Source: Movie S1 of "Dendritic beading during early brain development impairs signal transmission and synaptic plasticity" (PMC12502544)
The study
The authors expose the developing mouse brain to excitotoxic conditions, such as the glutamate receptor agonist NMDA, and examine neuronal activity, dendrite shape and synaptic function in acute slices and awake pups.

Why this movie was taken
It is part of the basic description of the NMDA model. A living coronal brain slice (450 µm thick, containing neocortex and hippocampus) from a Thy1-GCaMP6s mouse pup, postnatal day 11-13, is filmed whole with a low-power (2×) fluorescence microscope. A subset of neurons expresses the calcium indicator GCaMP6s (brighter when calcium rises). Intensity is shown in false colour, apparently dark blue/purple for low and orange/yellow for high. Single panel; no regions are labelled. The movie starts at baseline; the text "NMDA (30uM)" refers to the drug, perfused for 10 min in this protocol. Acquired at about 20 Hz according to the movie legend (10 Hz in the methods), median filtered; playback 120×. No clock is printed. Scale bar stated as 1 mm.

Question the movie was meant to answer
Does neuronal calcium signal across the slice change when NMDA is applied, and if so where and with what time course?

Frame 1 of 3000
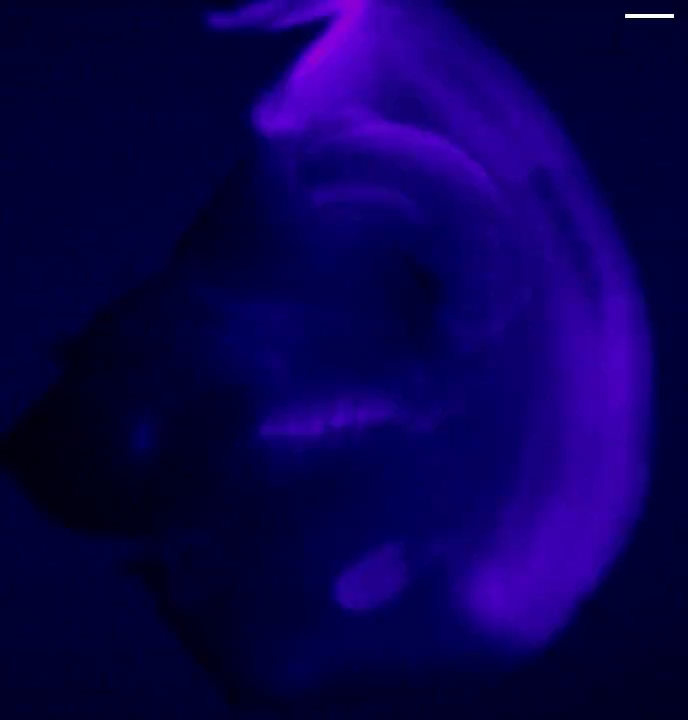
This is one hemisphere of a living pup brain cut coronally. The neocortex forms the outer mantle, the hippocampus curls beneath it, and the thalamus and deeper brain lie toward the midline and base. Excitatory neurons here signal with glutamate. NMDA receptors pass calcium only when glutamate (with a co-agonist) is bound and depolarization has relieved their magnesium block, so calcium entry is normally brief and pumps and exchangers clear it. Bath NMDA bypasses synaptic release, and the experiment asks whether neurons then load with calcium, where, and for how long.

At baseline the GCaMP6s signal is low everywhere, consistent with low resting calcium. It is strongest in the dorsomedial cortex, probably retrosplenial at this hippocampal level, continues down the lateral cortical mantle to its ventral end, and traces thin arcs in the hippocampus, probably CA1 and, inside it, part of the dentate gyrus. A narrow striated band in the deep brain is probably bundles of labelled axons. An oval patch medial to the ventral cortex may be an amygdala nucleus or another axon tract. Most of the thalamus is dim.

This pattern need not mean more activity: Thy1 drives GCaMP in only a subset of neurons, so resting brightness also follows expression and cell density, and dim regions may simply lack reporter. One frame cannot show ongoing firing.

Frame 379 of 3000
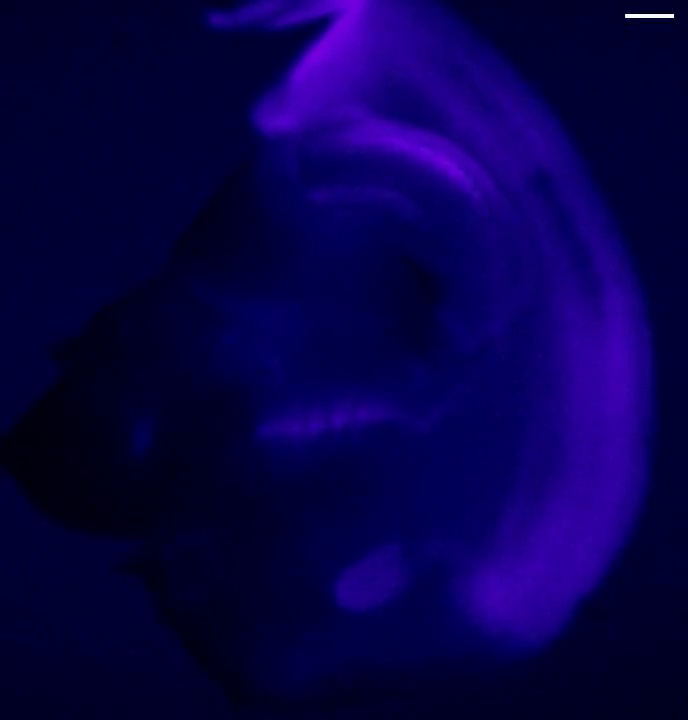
CA1 pyramidal neurons are firing together in brief bursts, with calcium cleared between them, while most of the slice stays near rest. The CA1 arc brightens at about frames 76, 206 (with a smaller second peak near 231), 311 and 376. Each burst rises within some 10 frames and then decays over several tens of frames, so frame 379 catches one just past its peak. The dorsomedial cortex fires its own larger transient near 216, just after a CA1 burst, and a small patch of ventral cortex flickers near 101. The presumed dentate band, the striated axon band and the lateral cortex show no matching rise, which argues against lamp or focus drift.

No NMDA label has appeared, so this is probably spontaneous population activity, with recurrent glutamate synapses recruiting the CA1 cells and calcium entering through voltage-gated channels and synaptic NMDA receptors. Synchronous bursts of this kind, in CA1 as well as cortex, are known from mouse slices in the second postnatal week (PMC7186407). The full return after each burst shows that clearance easily outpaces entry.

The whole slice also dims slightly over the first 100-150 frames, axons included, so that fade is probably bleaching or lamp settling rather than falling calcium.

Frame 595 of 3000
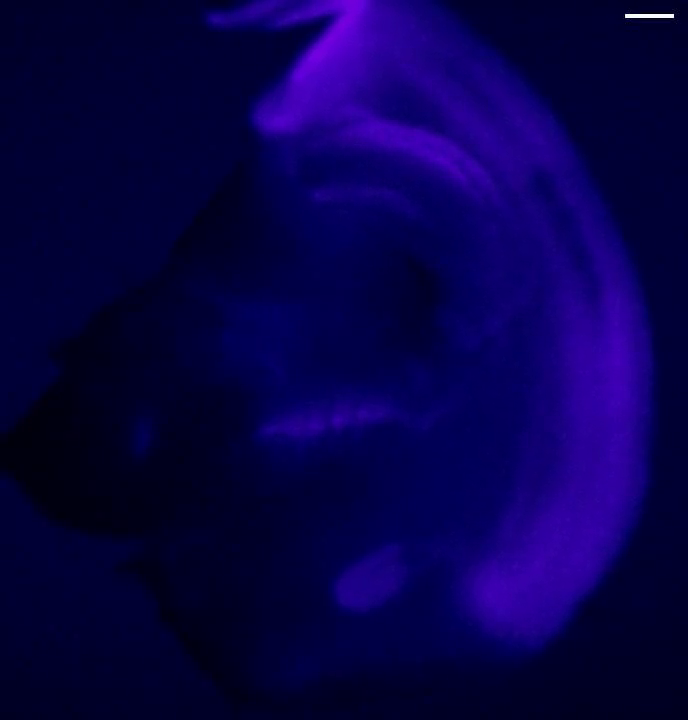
CA1 neurons keep firing in regular synchronous bursts and clear their calcium after each one. Further bursts peak near frames 451, 518 and 573, so the spacing shortens from about 75 to 55 frames, and the slight elevation at 595 is the tail of the last burst. Each return to baseline shows that pumps and exchangers keep up.

The dorsomedial cortex has its own larger transient, which peaks near frame 396, while CA1 is already falling from its burst at 376, and is largely gone by 450. It does not accompany the later CA1 bursts. The two networks can therefore be active at different moments, and a lamp change cannot explain it. The dentate band and the striated axon band stay steady.

With no drug label and no spread, this is spontaneous network activity, probably generated through recurrent glutamate synapses with action potentials opening calcium channels. In second-week mouse slices CA1 and entorhinal cortex likewise burst with only partial synchrony (PMC7186407), which fits the loose coupling seen here. Why CA1 bursts more often than dorsomedial cortex is not shown; stronger recurrent drive or shorter recovery in the hippocampal network are guesses.

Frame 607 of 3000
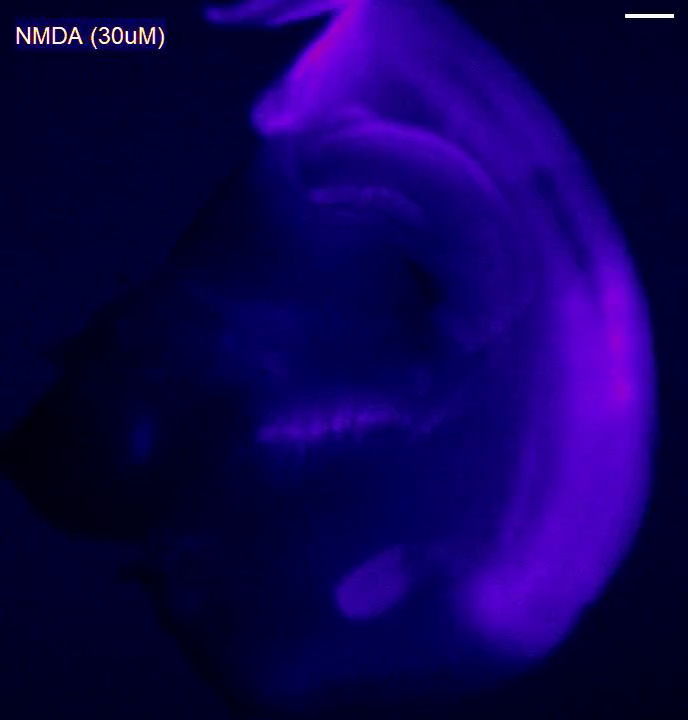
Lateral neocortical neurons are raising their calcium together just after the NMDA label appears, first seen at frame 599. This has to be separated from a second change. As the label comes on, most of the slice, including the striated axon band, steps up by as much as a quarter while the empty field around it darkens. The recording was therefore probably restarted or refocused here, and an unseen interval may separate the baseline from what follows.

On top of that step, the middle and dorsal parts of the lateral mantle gain a further third to a half between about 601 and 606. The rise runs through the cortical depth and looks brightest in a strip parallel to the pia, probably in layer 2/3. CA1, the dentate band and the dorsomedial cortex do not join, so this later rise is regional and is calcium.

Arriving NMDA could be depolarizing these cells, easing the magnesium block and admitting calcium through NMDA receptors, with recurrent firing adding more through voltage-gated channels. A spontaneous cortical burst is equally possible this early, since the label may mark perfusion onset before the drug penetrates the tissue, and CA1 and dorsomedial cortex were already bursting without it.

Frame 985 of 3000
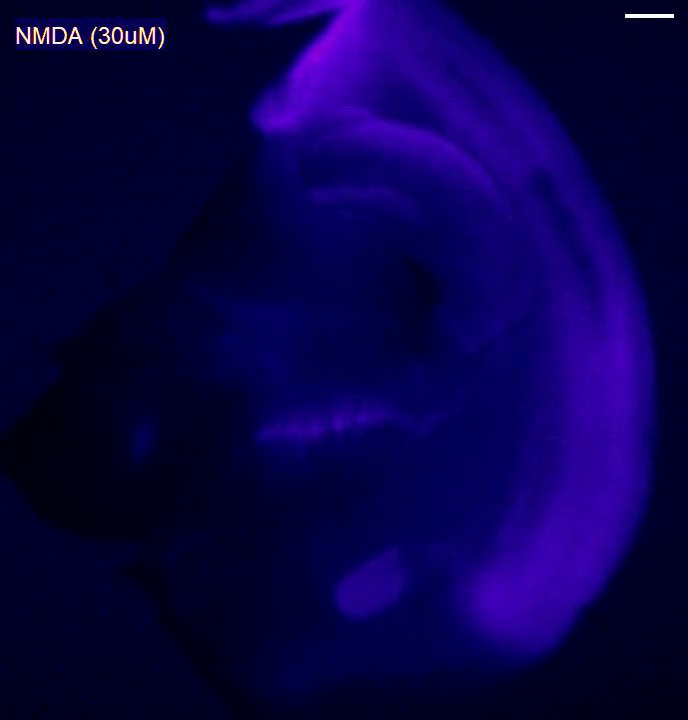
Lateral cortical neurons complete their burst and then clear the calcium. After 607 the rise travels dorsally: the dorsolateral strip peaks near frame 616 at about two and a half times its level at label onset, while the part first recruited is already fading. Dorsomedial neurons fire near 626. Both are almost back to rest by about 670. An event that is recruited from place to place and then cleared favours a synchronous network burst over sustained calcium loading, though a brief response to the first NMDA cannot be excluded.

With the NMDA label on throughout, no region holds a lasting rise. The drug may not yet have reached an effective concentration, given the perfusion delay and diffusion into a thick slice. Alternatively, magnesium may still block most NMDA receptors until the neurons depolarize enough.

The networks still fire, but seldom. CA1 gives a single, weaker burst near 761, where before the label it burst every 55-130 frames, and dorsomedial cortex fires near 946; each clears. Low NMDA could be changing excitability, for instance by driving inhibitory cells, but a change in the slice across the break in recording would do the same. The general fade until about 750, axons included, repeats the one at the start of the movie and is probably bleaching or settling.

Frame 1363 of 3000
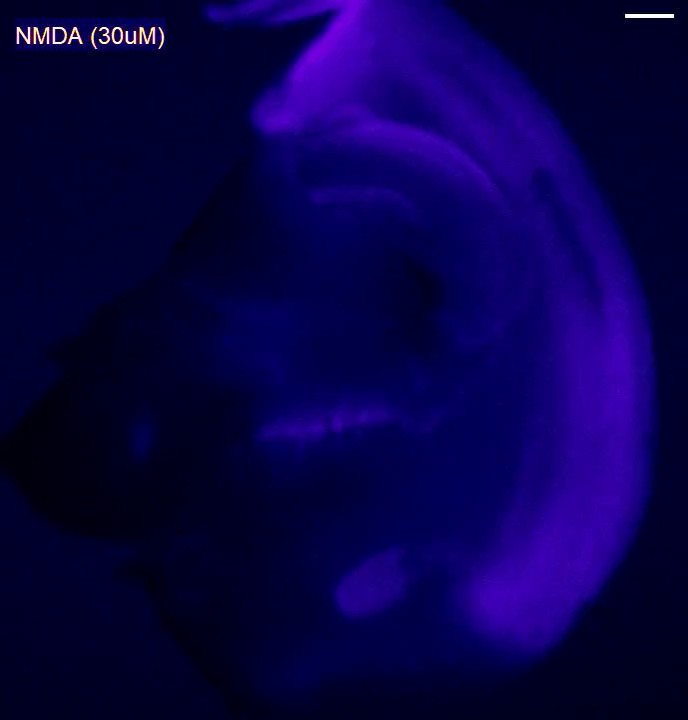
CA1 and dorsomedial cortical neurons still fire only isolated bursts under NMDA, and calcium returns to rest after each one. Dorsomedial cortex fires near frames 1006 and 1216. CA1 fires near 1051, 1111 and 1326, and by 1363 it is back at its resting level. A small patch of ventral cortex brightens briefly near 1156. The rest of the lateral mantle, the dentate band and the striated axon band stay nearly level, so these are local network events and not lamp changes.

The CA1 events are less than half the size of those before the label and confined to its dorsolateral end, so fewer pyramidal cells are probably recruited, or each admits less calcium. The dorsomedial events are nearly as large as at baseline, so the weakening is specific to CA1. Low NMDA could be exciting inhibitory neurons or inactivating part of the excitatory network, but a change in the hippocampus unrelated to the drug would look the same.

Either way, calcium does not build up or spread, so clearance still exceeds entry. Overload would need more effective drug or stronger relief of the magnesium block.

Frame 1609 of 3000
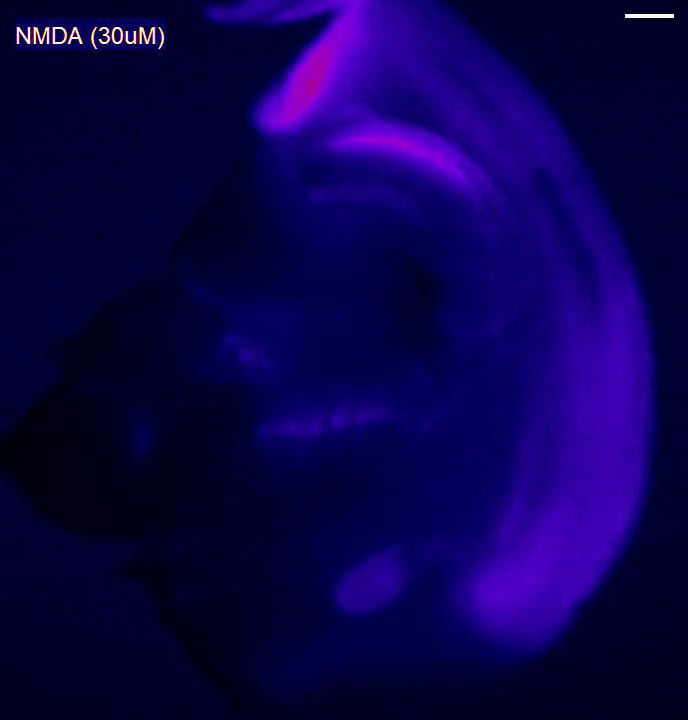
NMDA now seems to act, and two networks answer differently: CA1 neurons build up calcium without clearing it, while dorsomedial cortical neurons begin rapid repeated bursting. The CA1 arc leaves its resting level for good near frame 1466 and climbs steadily to about one and a half times that level or more by 1609, well above any earlier burst. Dorsomedial cortex, which had fired only at long intervals, bursts near 1466, 1491, 1516, 1546, 1566 and 1586 and is rising again at 1609. It falls most of the way back each time, while the level between bursts creeps up only slightly.

A small patch in the medial deep brain, probably thalamus, begins to climb with CA1. By 1606 the deep layers of the ventral cortex have stepped up too. The dentate band, the rest of the lateral mantle and the striated axon band stay near level, which argues against lamp drift.

Probably NMDA has reached an effective level in the tissue, and the depolarization it causes frees more receptors from magnesium. In CA1, entry then outpaces clearance. In dorsomedial cortex, tonic depolarization may bring the recurrent network to threshold every 20-30 frames, with inhibition or afterhyperpolarization ending each burst. The regional differences may reflect receptor density, inhibition, drug access or reporter expression.

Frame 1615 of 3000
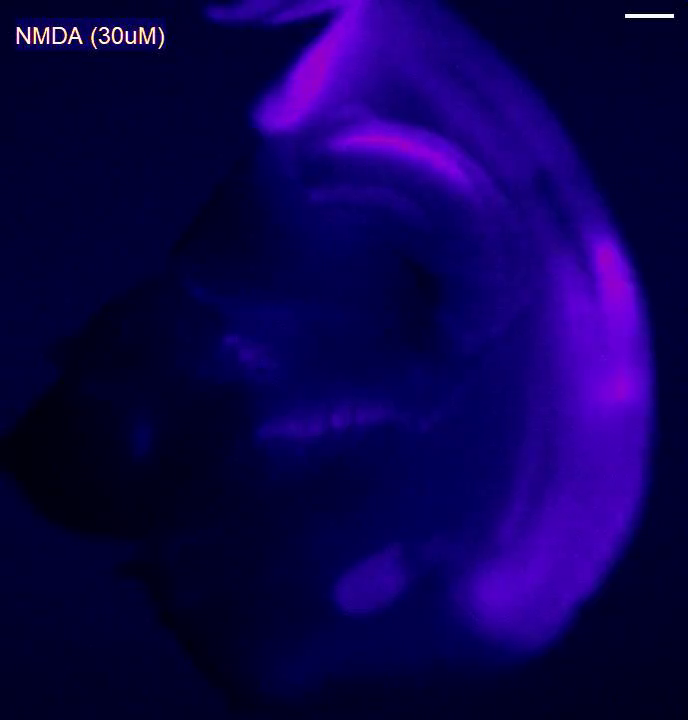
Lateral neocortical neurons have now abruptly joined the response, while CA1 stays loaded with calcium. Between frames 1609 and 1615, a superficial strip, probably layer 2/3, brightens strongly at its dorsal end and at a second focus further ventrally. The cortex between them and the deeper layers beneath rise more weakly, so the recruitment seems to run through the cortical depth. The ventral mantle, whose deep layers had stepped up just before, barely changes further, as do the dentate band and striated axon band, and the dorsomedial cortex is coming down from its own latest burst, which rules out a lamp change.

A jump within six frames is much faster than CA1's build-up, so it probably reflects neurons recruiting one another through recurrent glutamate synapses, with depolarization opening calcium channels and unblocking NMDA receptors, rather than drug diffusion alone. The same territory fired just after the label appeared and then cleared its calcium, so this could be another burst. Persistence or advance into neighbouring cortex would instead suggest sustained NMDA-driven entry or a spreading depolarization; the two foci appear within one sampling step, so no travelling front is established.

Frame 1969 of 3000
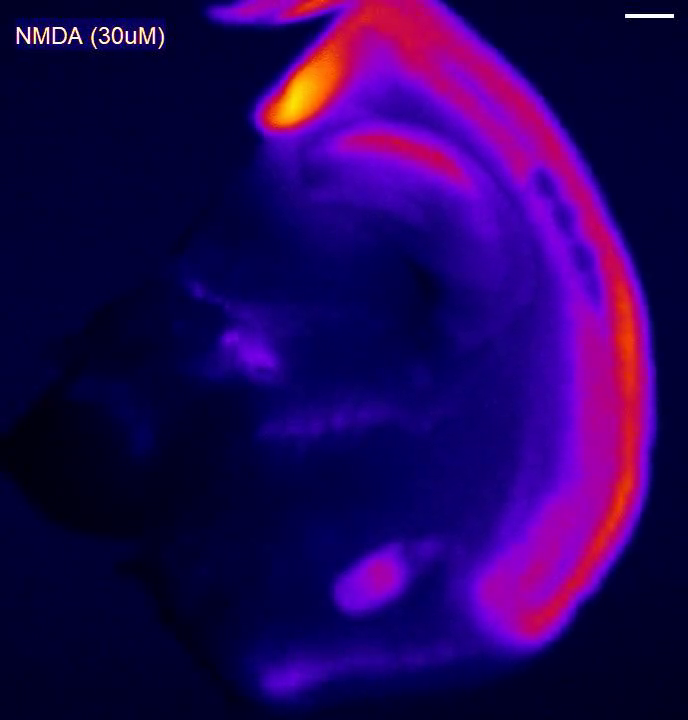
Neocortical neurons pass from synchronous bursting into sustained calcium loading. Dorsomedial bursts come ever faster, from about 25 frames apart to about 10 near frame 1750-1820, on a floor that roughly doubles. After about 1830 separate bursts are no longer seen and the signal simply climbs. The lateral burst at 1615 clears by 1674 except for a small residue. A larger one ignites in the dorsolateral cortex at 1701, spreads through the depth and along the mantle in both directions by 1716, and clears mostly by about 1780. A third near 1861 falls back only partly, because superficial lateral and dorsal cortex are by then rising steadily together. CA1 gains about as much again as it had by 1615.

Stronger depolarization would lift more magnesium block and shorten the recovery between bursts until entry exceeds clearance. Loss of separate bursts at high calcium fits sodium-channel inactivation, but bursts too close for slow GCaMP6s, or for this sampling, would look the same.

Superficial and deep layers flank a row of dim ovals, probably layer 4 barrels: layer 4 cells did not express in Thy1-GCaMP6 lines (PMC4177405), so they need not be resistant. The thalamic patch, ventral edge and deep oval also rise, the last supporting amygdala neurons over axons. The striated axon band stands out from its surroundings no more than before, arguing against lamp drift.

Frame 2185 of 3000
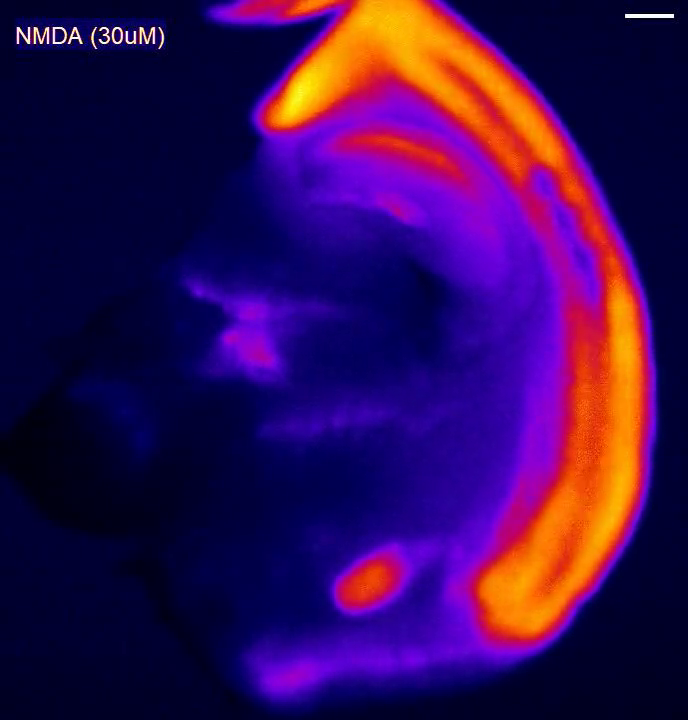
Neocortical neurons are still gaining calcium, and the deep layers are now catching up with the superficial ones. The rise steepens after about 2077 and is especially strong in the deep layers at the ventral end of the mantle, which add a sudden step near 2091 and lose part of it again, as if a local burst rode on the loading. Otherwise long stretches of cortex climb together with no front visible, so sustained NMDA-driven entry seems likelier here than a single travelling depolarization. The steepening would fit depolarization progressively relieving magnesium block.

Dorsomedial neurons, the first cortex to load, gain little while neighbouring dorsal cortex reaches nearly their level. Entry and clearance may have balanced there, or GCaMP6s may be nearing saturation.

CA1 gains more slowly. The lateral end of the presumed dentate band brightens from about 2100 and a distinct patch stands out by 2149 and 2185, with the medial part still dim. Dentate granule cells are known to rest at very negative potentials (PMC3540408), which could delay unblocking. The thalamic patch and deep oval also rise. The striated band brightens only with the haze around it, so it is not loading, and the slight brightening of the barrel-like ovals may likewise include scattered light.

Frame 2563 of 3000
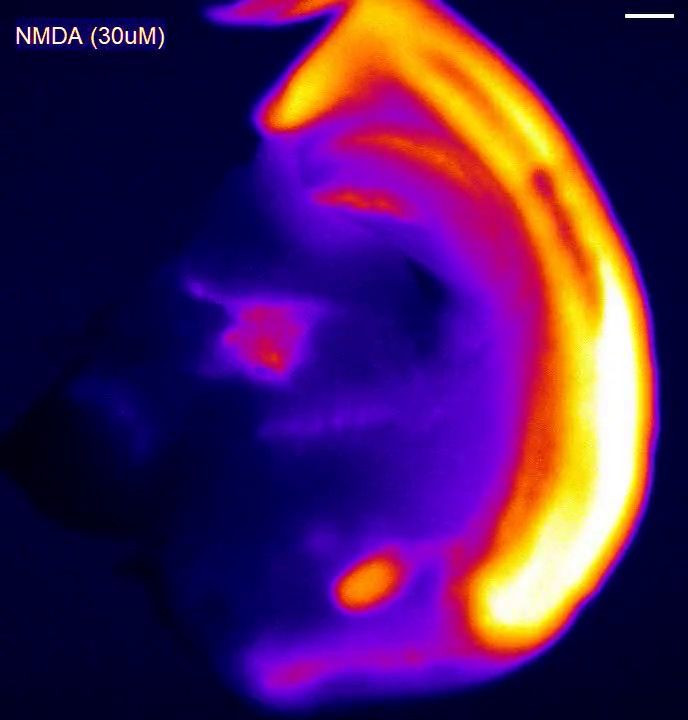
Neocortical neurons move from steep calcium loading to a high plateau, in sequence rather than all at once. Dorsal cortex stops rising near frame 2250, and the point of arrest passes through dorsolateral to lateral cortex by about 2350, with ventral cortex levelling at about 2330. Lateral cortex overtakes the dorsomedial neurons that loaded first. The brightest cortex reaches the display limit, so further rises there could be hidden.

The plateau is not quiet. From about 2440 to 2510 dorsal and dorsolateral cortex, including the row of barrel-like ovals, gain a second rise across their depth. From about 2510 the superficial dorsal layers fall while deeper lateral layers are still rising. This delayed, advancing change suggests a second regenerative depolarization, perhaps carried by potassium or glutamate, but swelling that alters brightness could contribute.

Within the dentate band a front runs from the lateral end toward the midline, its steepest rise passing mid-band near 2210-2280 and the more medial part near 2330; the most medial part is still gaining at 2563. This order suggests neighbouring neurons depolarize one another, although graded drug access could also produce it. CA1 levels off and then rises slightly at its lateral end, and a second focus lights up in the thalamic patch near 2400.

The striated band gains only surrounding haze. Sustained calcium here indicates persistent loading, not cell death.

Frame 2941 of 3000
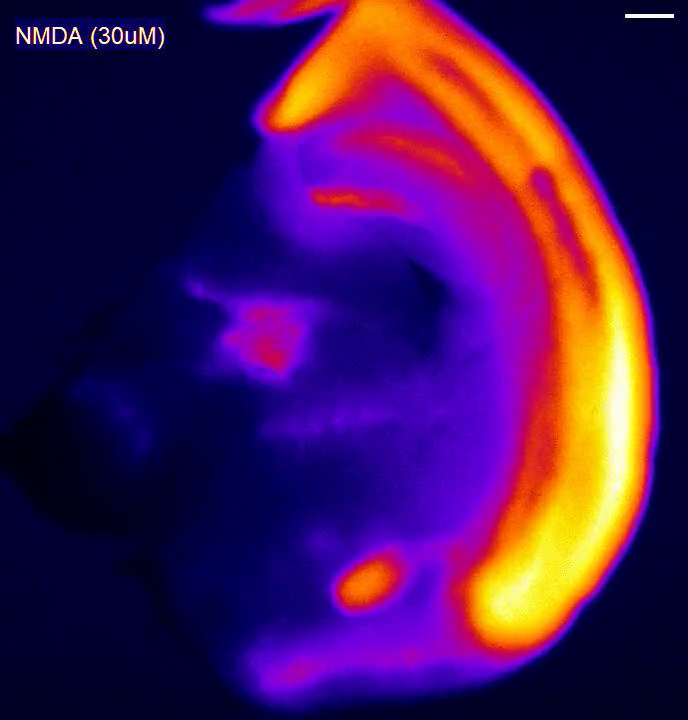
Neocortical neurons come down from their calcium plateau although the NMDA label is still on, and the decline sweeps from dorsal to ventral. Dorsal and dorsolateral cortex fall fastest just before about frame 2620, mid-lateral cortex near 2700-2750 and the ventral mantle only after about 2850. Ahead of the fall, the deep layers of lateral cortex first rise: their peak creeps ventrally, from about 2550 to 2730, over a little less than a quarter of the mantle's length, and then turns down. CA1, the deep oval and the thalamic patch decline modestly without such a sweep. Most cortex remains far above its resting level.

A slow rise followed by a fall that moves through the tissue resembles a spreading event, in which released potassium or glutamate depolarizes the next neurons. No voltage, potassium or light-scattering signal was recorded, so this is a guess. Behind it, entry is probably weakening relative to clearance: calcium-dependent desensitization is known to reduce NMDA-receptor opening (PMC6233507), and sustained depolarization can inactivate calcium channels. Uniform bleaching would not travel, though it may add to the loss, and swelling could contribute.

The medial dentate band goes against the trend, still gaining calcium until about 2750 and then holding, while its lateral part fades. The neurons recruited last are thus the last to peak.

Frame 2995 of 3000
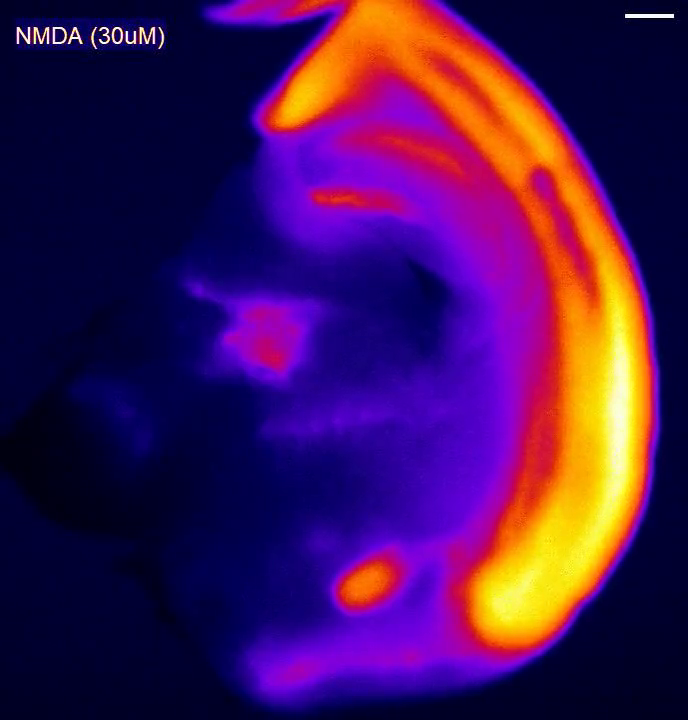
Neocortical neurons stay loaded with calcium to the end of the recording, with only a slight further decline. The superficial lateral strip fades a little more between frames 2941 and 2995, continuing the slow fall from the plateau, while CA1, the dentate band, the thalamic patch and the deep oval hardly change. Clearance therefore still outpaces entry only marginally in the most loaded cortex, although bleaching could account for a loss this small.

No burst like those in CA1 and lateral cortex earlier stands out. Sustained depolarization may be holding sodium channels inactivated and preventing synchronous firing, but these samples could miss brief events and a near-saturated GCaMP6s could hide them.

The NMDA label is still on, so the movie shows a delayed, regionally staggered and lasting calcium rise, strongest in neocortex. It cannot show whether neurons recover after washout or are injured, and dim regions may simply lack reporter.

